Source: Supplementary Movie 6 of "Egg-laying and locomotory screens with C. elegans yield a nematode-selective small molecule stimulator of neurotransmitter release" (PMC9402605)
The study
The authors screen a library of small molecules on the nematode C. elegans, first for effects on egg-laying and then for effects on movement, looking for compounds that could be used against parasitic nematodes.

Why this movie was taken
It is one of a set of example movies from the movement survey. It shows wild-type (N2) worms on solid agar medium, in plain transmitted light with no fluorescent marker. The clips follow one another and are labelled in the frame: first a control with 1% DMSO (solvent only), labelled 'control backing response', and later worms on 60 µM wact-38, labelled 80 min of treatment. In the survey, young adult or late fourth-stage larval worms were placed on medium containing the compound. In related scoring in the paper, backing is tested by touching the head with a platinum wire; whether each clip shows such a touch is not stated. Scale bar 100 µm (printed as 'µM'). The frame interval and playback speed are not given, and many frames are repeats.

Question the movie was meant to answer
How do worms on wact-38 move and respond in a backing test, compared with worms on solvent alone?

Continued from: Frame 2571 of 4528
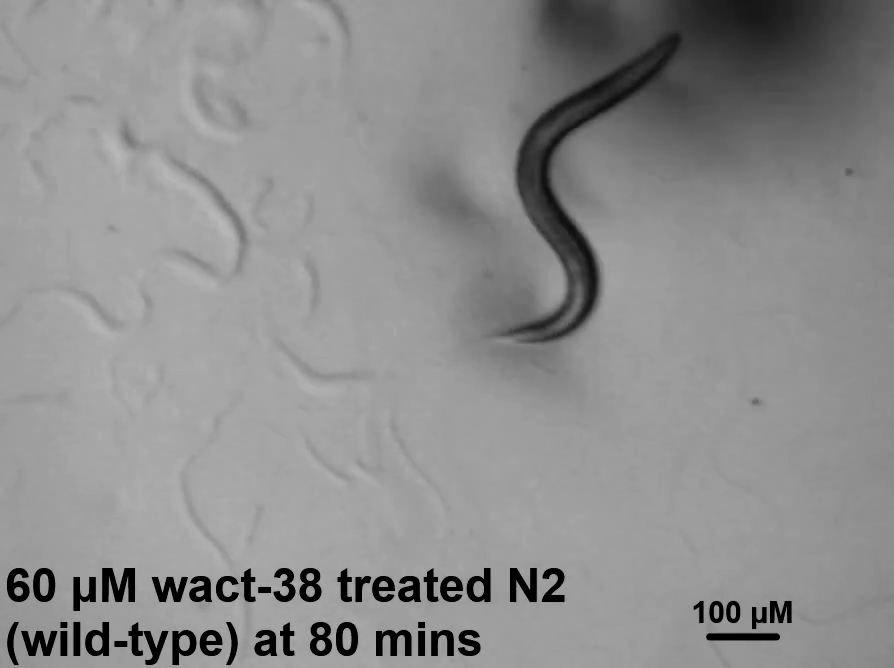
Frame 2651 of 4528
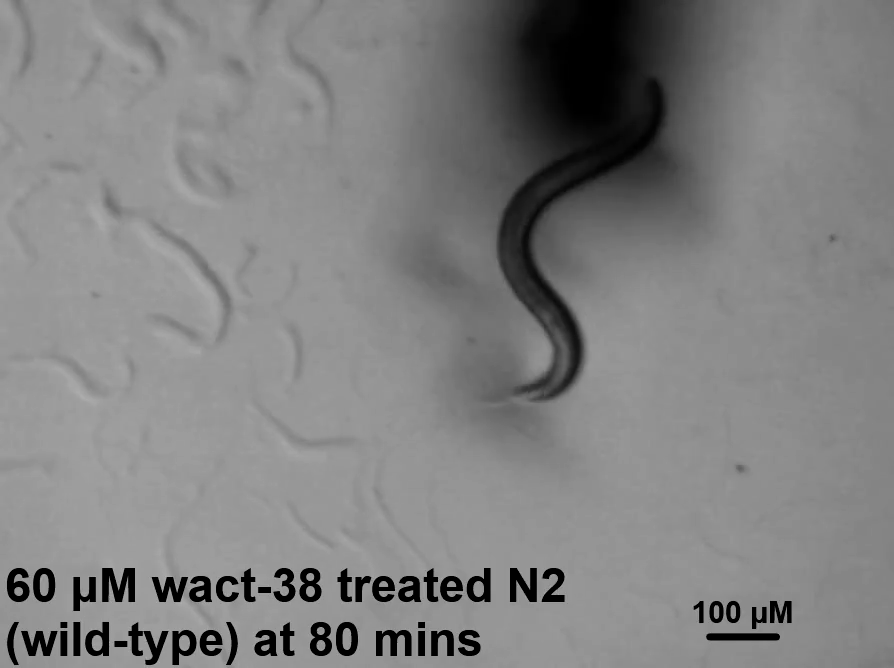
The wact-38 worm now backs up after the tool comes down on its head, so the path from head sensation, if touch was made, to reversal is not abolished. It first crawls forward by about a fifth of a body length, the tail leaving its old curve, then pauses with the tail parked. The sharply focused tool, probably near the agar, hides the head, and only afterwards does the tail slide back into its groove by roughly a tenth of a body length or more. The head reappears, drawn back along its own curve, while the mid-body bends stay nearly fixed on the agar.

That order favours an evoked switch from AVB/B-type to AVA/A-type drive, though contact is hidden. It weakens my earlier suggestion of lost touch sensing or habituation; the previous approach may simply have missed. The reversal so far is shorter than many on DMSO, but it may still be under way, so reduced persistence on wact-38 remains a guess.

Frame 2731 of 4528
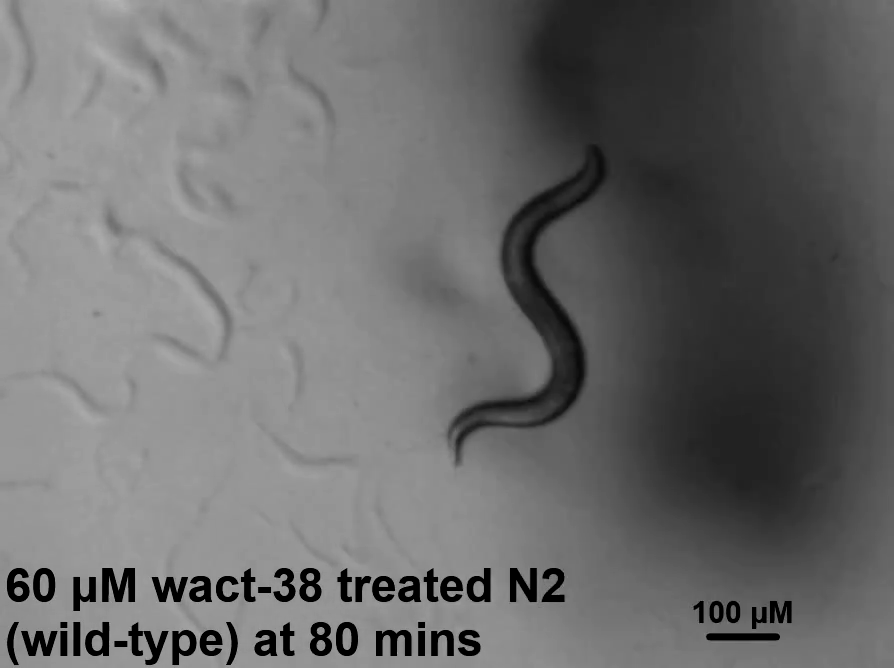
The wact-38 worm carries this reversal well past its start, so the backing was still under way when I called it short. Measured against the agar marks, the head withdraws along its neck's curve by about a further sixth of a body length and the tail advances by a similar amount, bringing the total to roughly a third. The tail straightens out of its hook and then flexes the other way, making a new bend while the mid-body bends stay nearly fixed on the agar. This fits a wave driven tail to head by A-type motor neurons, and it weakens my guess that wave propagation through the mid-body is impaired.

The tail then parks, and the head tip straightens and curls to the other side. Drive to reverse is probably fading, with neck motor neurons active before a turn or a new crawl; neither is visible yet. DMSO worms went about two-thirds of a body length or more before their backing faded after the tool reached the head, so this trial fits a reversal that starts normally but is less persistent on wact-38, although touch force may also have differed.

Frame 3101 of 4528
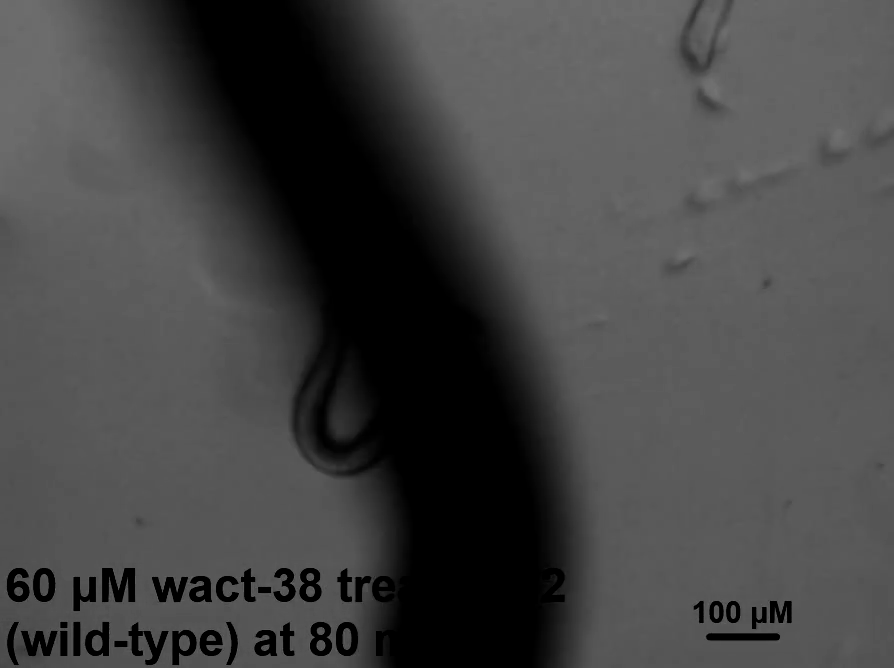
The wact-38 worm first resumes crawling, resolving the parked pause I left open, and then gives its clearest reversal so far. Its tail slides forward as the tool covers its head. After the tool lifts, the head withdraws and the tail pushes out into a hook, for roughly two-fifths of a body length in all. The body's bends deepen rather than flatten, so AVA/A-type drive and opposing muscle contraction remain available. The reversal is still shorter than those seen on DMSO after the tool met the head, so reduced persistence stays plausible, although contact is again hidden.

The worm then goes back to crawling without an omega turn. The neck bends across to the other side, and the worm advances in a modestly changed direction. In other work, short touch-evoked reversals usually end in shallow bends, and omega turns follow longer ones (PMC3614513), so the missing turn may simply follow from the short reversal. The sharply focused tool covers its head again, yet the worm keeps crawling forward with no sustained backing, so the response is unreliable from one approach to the next.

In a new field, a probably different treated worm lies partly under the tool with its visible part bent into a tight U. This could be a turn, an abnormal coil or displacement by the tool; one view cannot decide.

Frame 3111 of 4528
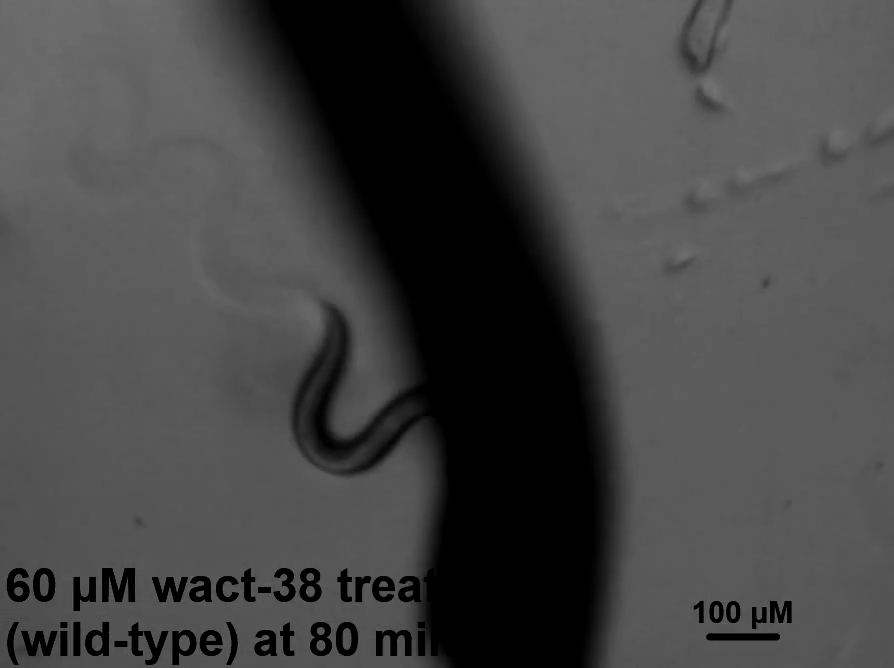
The wact-38 worm keeps an ordinary crawling posture, and no backing is visible yet. As the tool shifts aside, the tight U I left open proves to be one deep bend of an S-shaped body. That bend has not clearly moved on the agar, which argues against an abnormal coil or displacement by the tool.

The newly exposed end narrows to a tip, probably the tail, and a wavy groove runs away from it. The worm therefore probably crawled here forward with alternating bends, as expected if AVB, the B-type motor neurons and opposing body-wall muscles still work on wact-38. The same groove would also lie ahead of a reversing tail, so the track alone does not show its present direction.

The other end, probably the head, stays under the tool, where touch cannot be seen. Over so short an interval, stillness could be a pause or a response not yet begun. The tail sliding back into that groove would show backing.

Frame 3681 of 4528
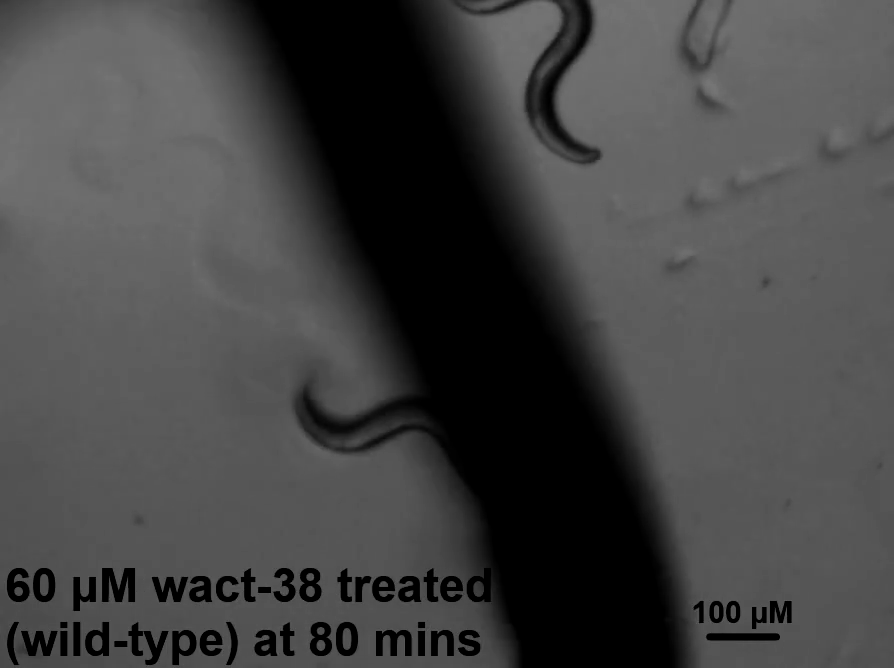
The wact-38 worm backs at least twice, returning each time to forward crawling without an omega turn. Once the tool leaves, its tail has slid roughly a tenth of a body length toward its old groove and hooked outward, the backing sign I was waiting for. It then crawls forward and is covered by the tool again; any backing there is unclear.

A further advance brings the head close to the tool's tip. Afterwards the head has withdrawn about a quarter of a body length along its own curve, while the tail curls into a tight hook and the mid-body bends stay nearly fixed on the agar. AVA/A-type drive and muscle alternation thus remain usable on wact-38, although contact is unresolved. The tail hook then opens and the tail edges forward as the tool covers the front half, so drive is probably passing to AVB.

A second worm crawls into view and swings its leading end, probably its head, showing that it too is not paralysed. The missing omega turns could reflect wact-38, or simply short, weakly driven reversals.

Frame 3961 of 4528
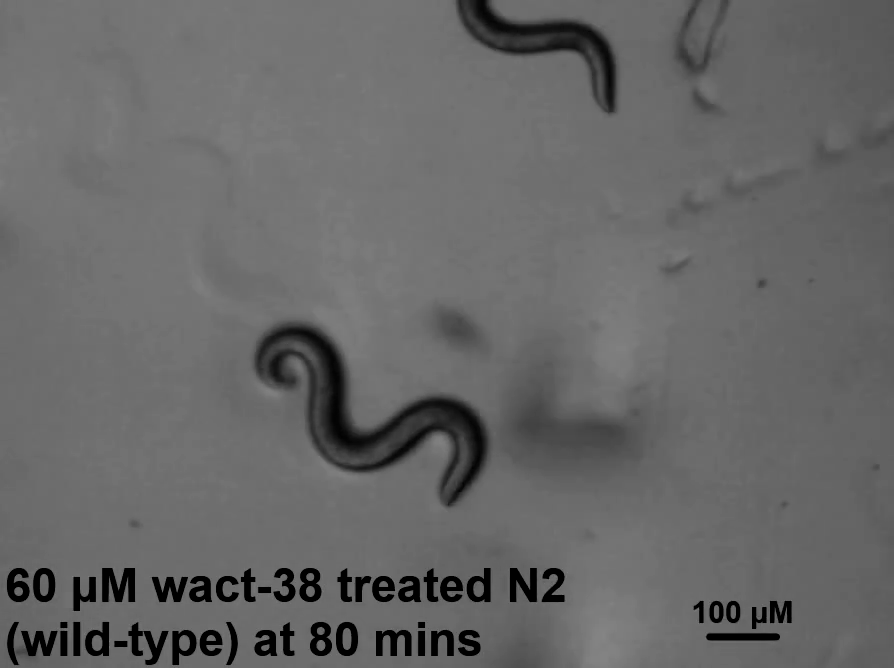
The wact-38 worm now makes another sustained reversal, after first crawling slightly forward with its head in a deep U. The tool then covers its front half; when it lifts, a new mark, probably a dent in the agar, lies beside the anterior body, so the tool likely pressed close by, though contact is hidden. The head next withdraws step by step along its curve, and the tail pushes out by roughly a third of a body length in all, continuing as the tool moves away. AVA/A-type drive can therefore outlast the stimulus, yet the worm again covers only about half the distance, or less, that DMSO worms backed after the tool met the head, which keeps reduced persistence plausible.

The tail tip winds into a tight curl rather than leading on in an open wave. Strong one-sided tail contraction or weak opposing relaxation under wact-38 could cause this, but normal variation could too. Anterior bends stay open, so this is not whole-body coiling, and no omega turn has appeared. The second worm extends and later withdraws its leading end, perhaps backing, though most of it is out of view.

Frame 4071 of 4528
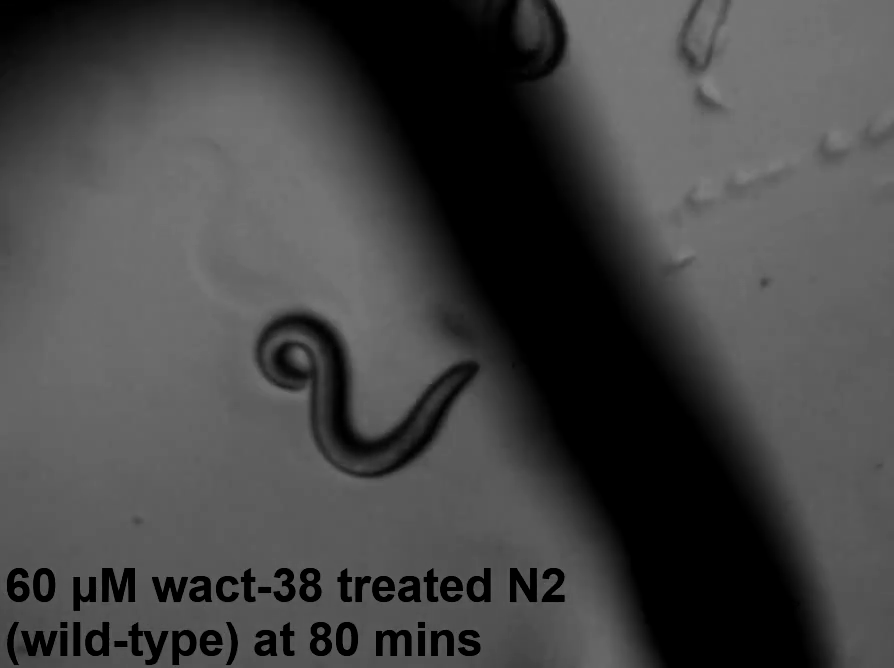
The wact-38 worm carries its reversal a little further, then stalls and moves its neck. Its head is drawn back out of the deep U by roughly a tenth of a body length, while the tail winds in until its tip meets the body and closes a ring. That fits the last of the AVA/A-type drive.

The neck then flexes to the other side, joining the mid-body bend as a DMSO worm's neck did before its omega turn. Here the flexion stays shallow, and the head extends outward as the tool comes in. Neck muscle can therefore switch sides, but no turn is completed, perhaps because drive is passing to forward crawling.

The tail ring persists after the backing slows, which slightly favours prolonged one-sided contraction or weak opposing relaxation, though normal variation remains possible. The second worm extends its visible end, then bends it the opposite way into a tight hook before the tool covers part of it. This may be a turn or a coil; the rest of its body is out of view.

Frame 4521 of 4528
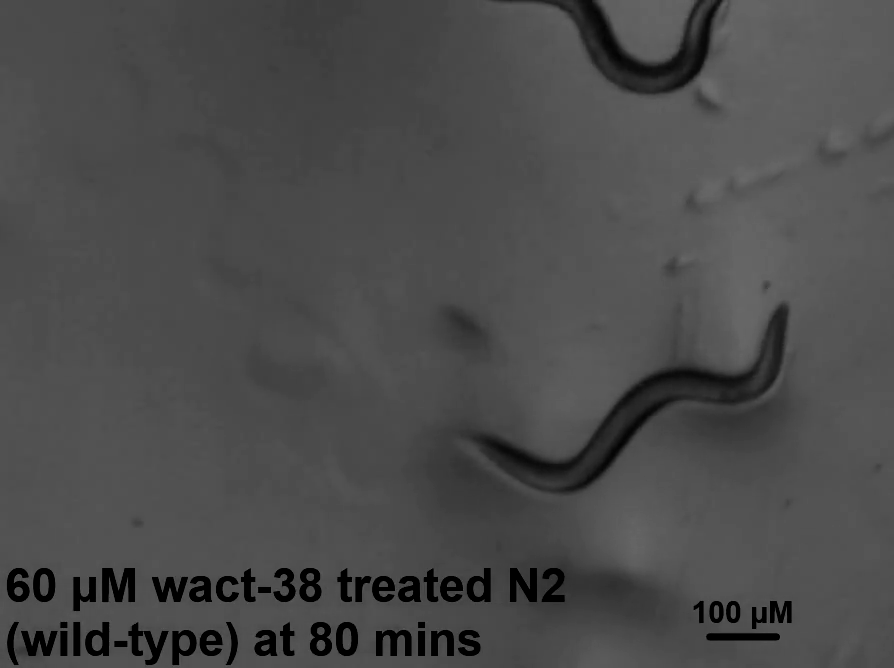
The wact-38 worm reopens its tail ring and crawls away, so the curl was a reversible posture rather than locked muscle, which weakens my suggestion of failed relaxation. The ring first widens while the anterior body straightens beside a new mark, probably a dent where the tool pressed. The tail then slips out, leaving the ring's imprint in the agar, and follows the body forward in shallow alternating bends for more than half a body length. Drive has probably passed to AVB and the B-type motor neurons.

The head meets the tool again and a fresh mark appears beside it, yet the worm is later still advancing. A brief backing could have been missed, but no sustained reversal follows. The second worm's hook also opens and re-forms, so it is not fixed.

Together, these treated clips show crawling and repeated backing retained at 80 min. Responses vary and no omega turn is seen, but a wact-38 deficit would need scored touches in many worms.

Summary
A crawling worm alternates dorsal and ventral muscle contraction against its elastic cuticle. In other work, AVB and B-type motor neurons drive forward waves, while head touch recruits AVA, AVD and AVE, whose A-type motor neurons drive backing. On DMSO, the first worm crawled, backed about two-thirds of a body length after the tool reached its head, and made an omega-like turn (frames 1–571). It then backed about four-fifths of a body length and turned in an open U (681–985). Another worm backed about one body length and coiled fully (1209–1441), then uncoiled into forward crawling by 1571. In a third field, one worm crawled forward until the tool covered its head, then backed about 1.2 body lengths (1649–1889).

From about frame 1901, worms had spent 80 min on wact-38. One paused, crawled, backed briefly (2111–2161), showed no sustained reversal in 2201–2571, then backed about a third and about two-fifths of a body length (2633–2731 and 2793–2913), but kept crawling at the next approach (3001–3097). A second-field worm backed repeatedly, by up to about a third (3111–3961), curled its tail into a ring by 4071, then uncurled and crawled away by 4521. The frame interval is unknown, so these are not real times.

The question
The movie answers it fairly well for these few worms. On wact-38, worms still crawl forward with alternating bends and can back after the tool approaches, so neither paralysis nor complete loss of backing is present at 80 min. What differs is how reliably and how far they back. On DMSO, the four reversals that followed the tool at the head covered about 0.65 to 1.2 body lengths, and two ended in a full omega turn and one in an open U. On wact-38, reversals reached at most about 0.4 of a body length, several approaches gave none (2201–2571, 3001–3017, 4249, 4417), and no treated worm clearly completed an omega turn. This fits the movie's published legend, which presents it as an example of a reversal-defective phenotype. Few worms are shown, contact is usually hidden, and touch force is uncontrolled, so the movie alone cannot prove the size of the deficit or locate its target.

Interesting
First, treated worms started reversals but did not sustain them, while forward crawling stayed good. wact-38 might weaken persistent AVA/A-type drive, or sensory input might be weaker. Confidence is moderate for the shorter reversals and low for the cause. Calibrated head touches in many blinded worms, compared with direct light activation of AVA, would separate the two.

Second, the missing omega turns may need no separate explanation. In other work, short touch-evoked reversals usually end in shallow bends, and omega turns follow longer ones (PMC3614513). Scoring turn probability against reversal length, blind to treatment, would show whether wact-38 also affects the RIM, SMD or RIV steps.

Third, one treated worm wound its tail into a ring during backing, and the ring persisted well after the backing slowed before opening (3961–4193). The posture is clear, but a drug cause is uncertain. It could reflect strong posterior A-type drive or weak GABAergic relaxation. Curvature tracking in many worms, with imaging of tail muscle and DD/VD neurons, would distinguish these.

